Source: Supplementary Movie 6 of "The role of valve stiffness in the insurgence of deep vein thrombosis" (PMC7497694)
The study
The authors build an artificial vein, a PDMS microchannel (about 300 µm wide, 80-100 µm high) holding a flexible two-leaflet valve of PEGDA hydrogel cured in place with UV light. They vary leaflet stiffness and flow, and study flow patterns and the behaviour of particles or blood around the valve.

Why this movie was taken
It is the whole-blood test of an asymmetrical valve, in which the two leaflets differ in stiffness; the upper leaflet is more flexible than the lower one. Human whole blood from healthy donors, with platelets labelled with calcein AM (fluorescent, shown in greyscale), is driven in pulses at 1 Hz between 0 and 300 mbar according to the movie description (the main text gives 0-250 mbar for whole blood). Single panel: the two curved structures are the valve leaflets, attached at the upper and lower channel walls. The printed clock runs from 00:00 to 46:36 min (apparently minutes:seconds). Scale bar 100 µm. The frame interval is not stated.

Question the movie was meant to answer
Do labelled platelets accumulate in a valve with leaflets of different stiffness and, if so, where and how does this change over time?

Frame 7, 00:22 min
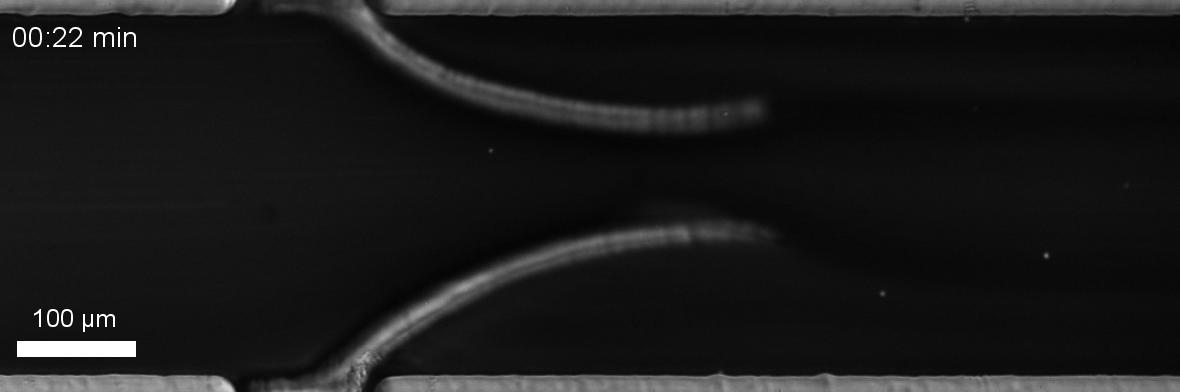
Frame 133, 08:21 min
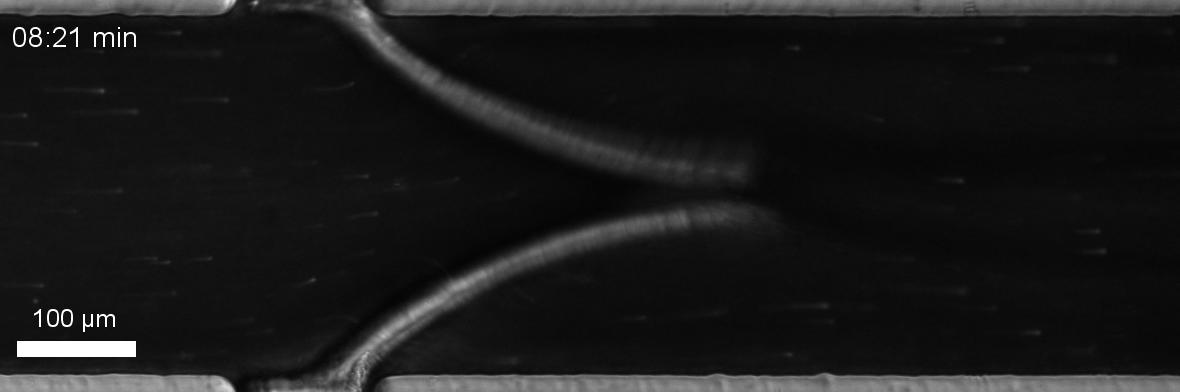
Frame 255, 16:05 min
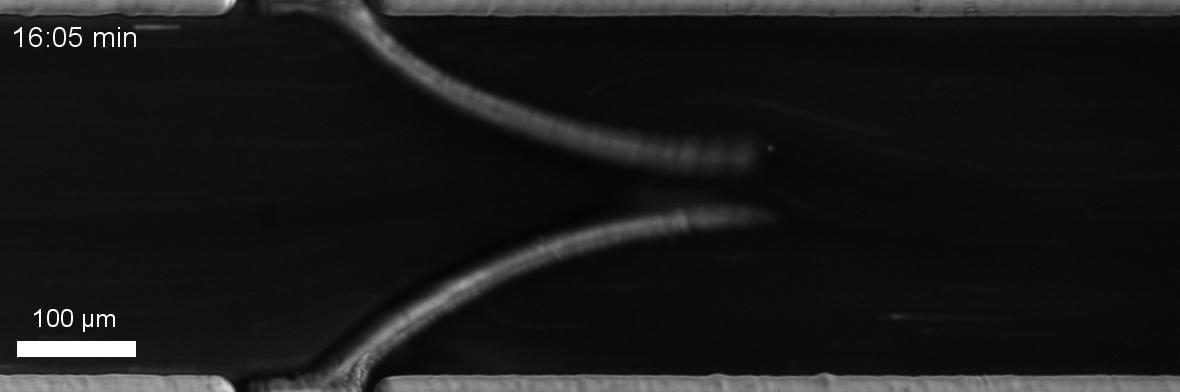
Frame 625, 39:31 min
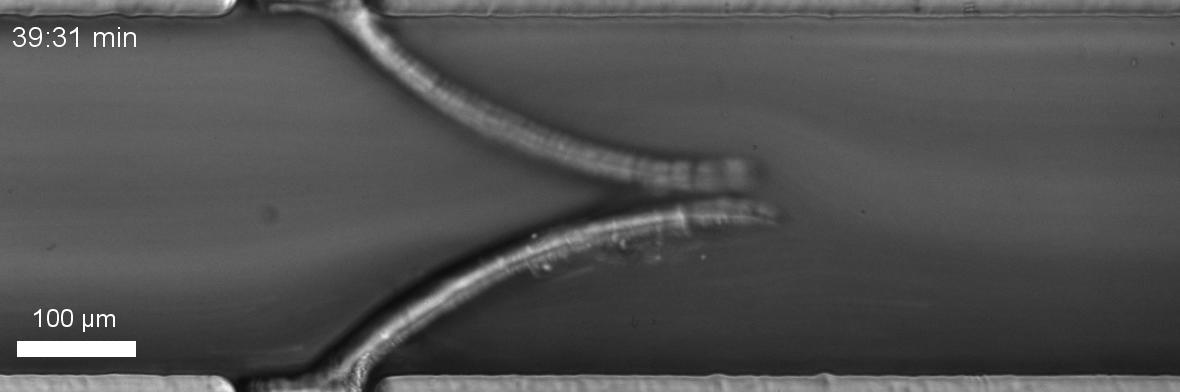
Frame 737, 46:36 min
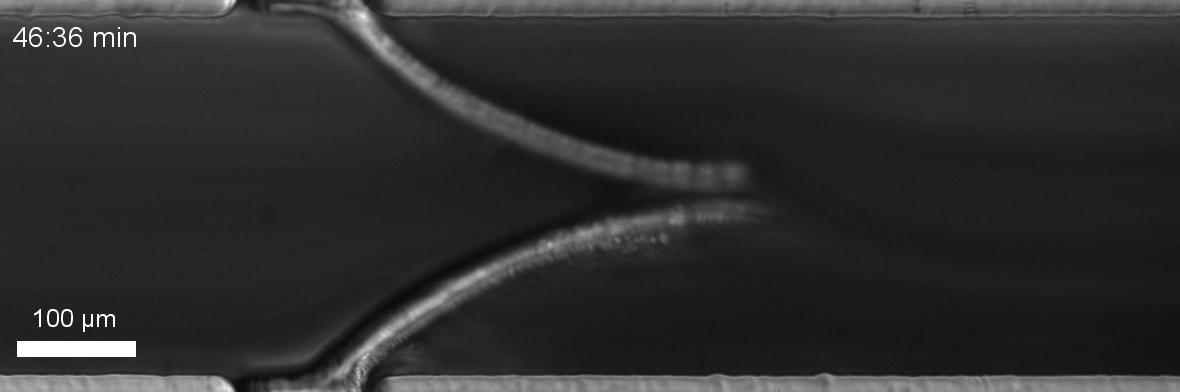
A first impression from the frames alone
Blood brightens abruptly near 34 min, flows as lanes of different brightness, then darkens again. Frames and kymograph: the blood stays dark for 34 min, becomes several times brighter within about a minute, and darkens between about 43 and 46 min, while the walls change little. From 34:34 lanes of different brightness run side by side through the valve. An abrupt start and partial reversal fit a plug of blood with few red cells better than calcein steadily leaking into plasma. Inference: red cells probably settled in the supply, so haematocrit changed in mid-experiment. That would alter viscosity, the shear on the leaflets, platelet delivery and the visibility of deposits together. The background does not mention it, and it could make growth look faster than it was.

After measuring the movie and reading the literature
Blood cleared mid-run while clot growth was measured
In the paper's one movie of blood in an uneven valve, the blood became much more see-through within about a minute at 34 minutes, most likely because it carried fewer red cells, and six of the eight points on the published clot-growth curve come from after that change.

Not tested, and not testable from the movie: haematocrit, events at the reservoir, and the deposit in fluorescence alone. What follows is one event in one movie, the only asymmetric-valve blood movie.

What is seen. For 34 minutes the blood is nearly opaque. From 34:04 it clears, from about 15-28 to 51-63 grey levels by 34:42 and 92-129 near 42 min, then falls in steps to 24-41. Side walls gain only a near-constant 11-17 levels, so lamp or gain is excluded as the main cause. Lanes bend with the flow; weaker lanes existed before.

What is inferred. Fixed specks block a similar share of light before and after and the clearest lanes reach wall brightness, so much of the signal is transmitted light and the clearing most likely means fewer red cells. Settling in the supply is a known way to get this, but a sample change or remixing would look alike. The leaflets' travel shows no step, so the first reader's idea of changed load is not supported.

Why it matters. Of the eight points in Fig. 6d, two come from dark blood and six from cleared blood. Fig. 6c shows the grey background; the text does not comment on it. Areas were evaluated in ImageJ, with details said to be in the supplement, which gives none for blood.

I tested visibility with a fixed threshold. Dust specks, which cannot grow, 'grew' from 0 to 46-131 um2 and back to 1. The back of the upper leaflet went from 6-37 to 110-493 and back to 1. The deposit went from 329 to 773 within about a minute, to 1703, then to 638. During most of the clear period, its area followed local brightness with little separate trend in time.

Against a pure artefact: the controls rise less than the deposit does. In dark blood the area grew steadily, about 6 um2/min, without tracking brightness. At the end it was still about twice its value before the clearing, in blood that was darker again but not fully. The paper's two dark-blood points extrapolate to about 5060 um2 at 42 min, close to the plotted value. The deposit and some growth are therefore real.

So the clearing is shown, its red-cell cause is likely, its origin is open, and a visibility bias is shown for my measure but not for the authors'. The kind of event is known; its place in this growth curve was not found in print. A fluorescence-only channel, or areas redrawn at matched blood brightness, would settle it.

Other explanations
Sample changed, diluted or remixed, or buffer entered: same optics, and it explains the reversal as well as settling does. About 25%, nested within red-cell loss. Leaflet pulsing shows no break, weak evidence against a long stop.
Haemolysis: lysed cells scatter less, and the device had been stored in water; sudden late onset, lanes and reversal fit less well. About 5%.
Calcein leaking into plasma: should be gradual and not reverse. About 4%.
Lamp, exposure, gain or display: contradicted by additive wall rise and lanes. About 2%.
Flow or red-cell aggregation: brightness does vary with pulse phase (about 13-28) but far less than the step, and leaflet travel is unchanged. About 2%.
Real growth only: the published 20-to-30 min rate (0.082/min, read from the plot) extrapolates to 5057 um2 at 42 min against about 5770 plotted, and a fit to all eight gives 0.081/min. This fits the authors' reading. It rests on two dark-blood points.
Changed load on the leaflets (first reader): no step in leaflet travel; fluid shear and viscosity were not measured.

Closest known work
Nearest: PMC12113853 (opened, passages): red-cell-rich then red-cell-depleted blood enters a chip in sequence after settling, with changed image intensity and velocity. Same kind of event; deliberate, no thrombus or valve.
PMC9229591 (opened, passages): red-cell sedimentation in a driving syringe lowers channel haematocrit, followed by image intensity, viscosity and pressure. Same mechanism and readout; deliberate.
PMC5620946, PMC9312500, PMC10456426 (not opened, abstracts): sedimentation and image-based haematocrit in microchannels.
PMC10174463 (keyword search only): successor vein-valve chip; no hit for sediment or reservoir, hematocrit only in a reference title.
Left as new: only that such an event, uncommented, lies inside this paper's whole-blood growth measurement.

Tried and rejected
Contrast-normalised areas fell at the clearing, which taken literally is opposite to growth; they are dominated by the bright leaflet edge in dark blood and are not used either way. A band nearer the leaflet carried about 1500 um2 of edge signal. Dimming the 34.7-35.5 min pixels to earlier brightness cuts 773 to 57 um2, well below the 329 really seen in dark blood, so it over-corrects and is only a bound. Correlation of Fig. 6d values with brightness (r 0.95 all, 0.76 last six) is confounded with time; values read by eye. Moving-spot counts depend on pulse phase; no claim on platelet delivery. Upper-leaflet tracking failed in a check, was redone in a check and still failed in a few frames at 41-43 min. The upper-leaflet control has few frames per window (5-16) and could include edge signal or a small unreported deposit. Time and brightness are partly collinear in the regression. Only every second frame was available.

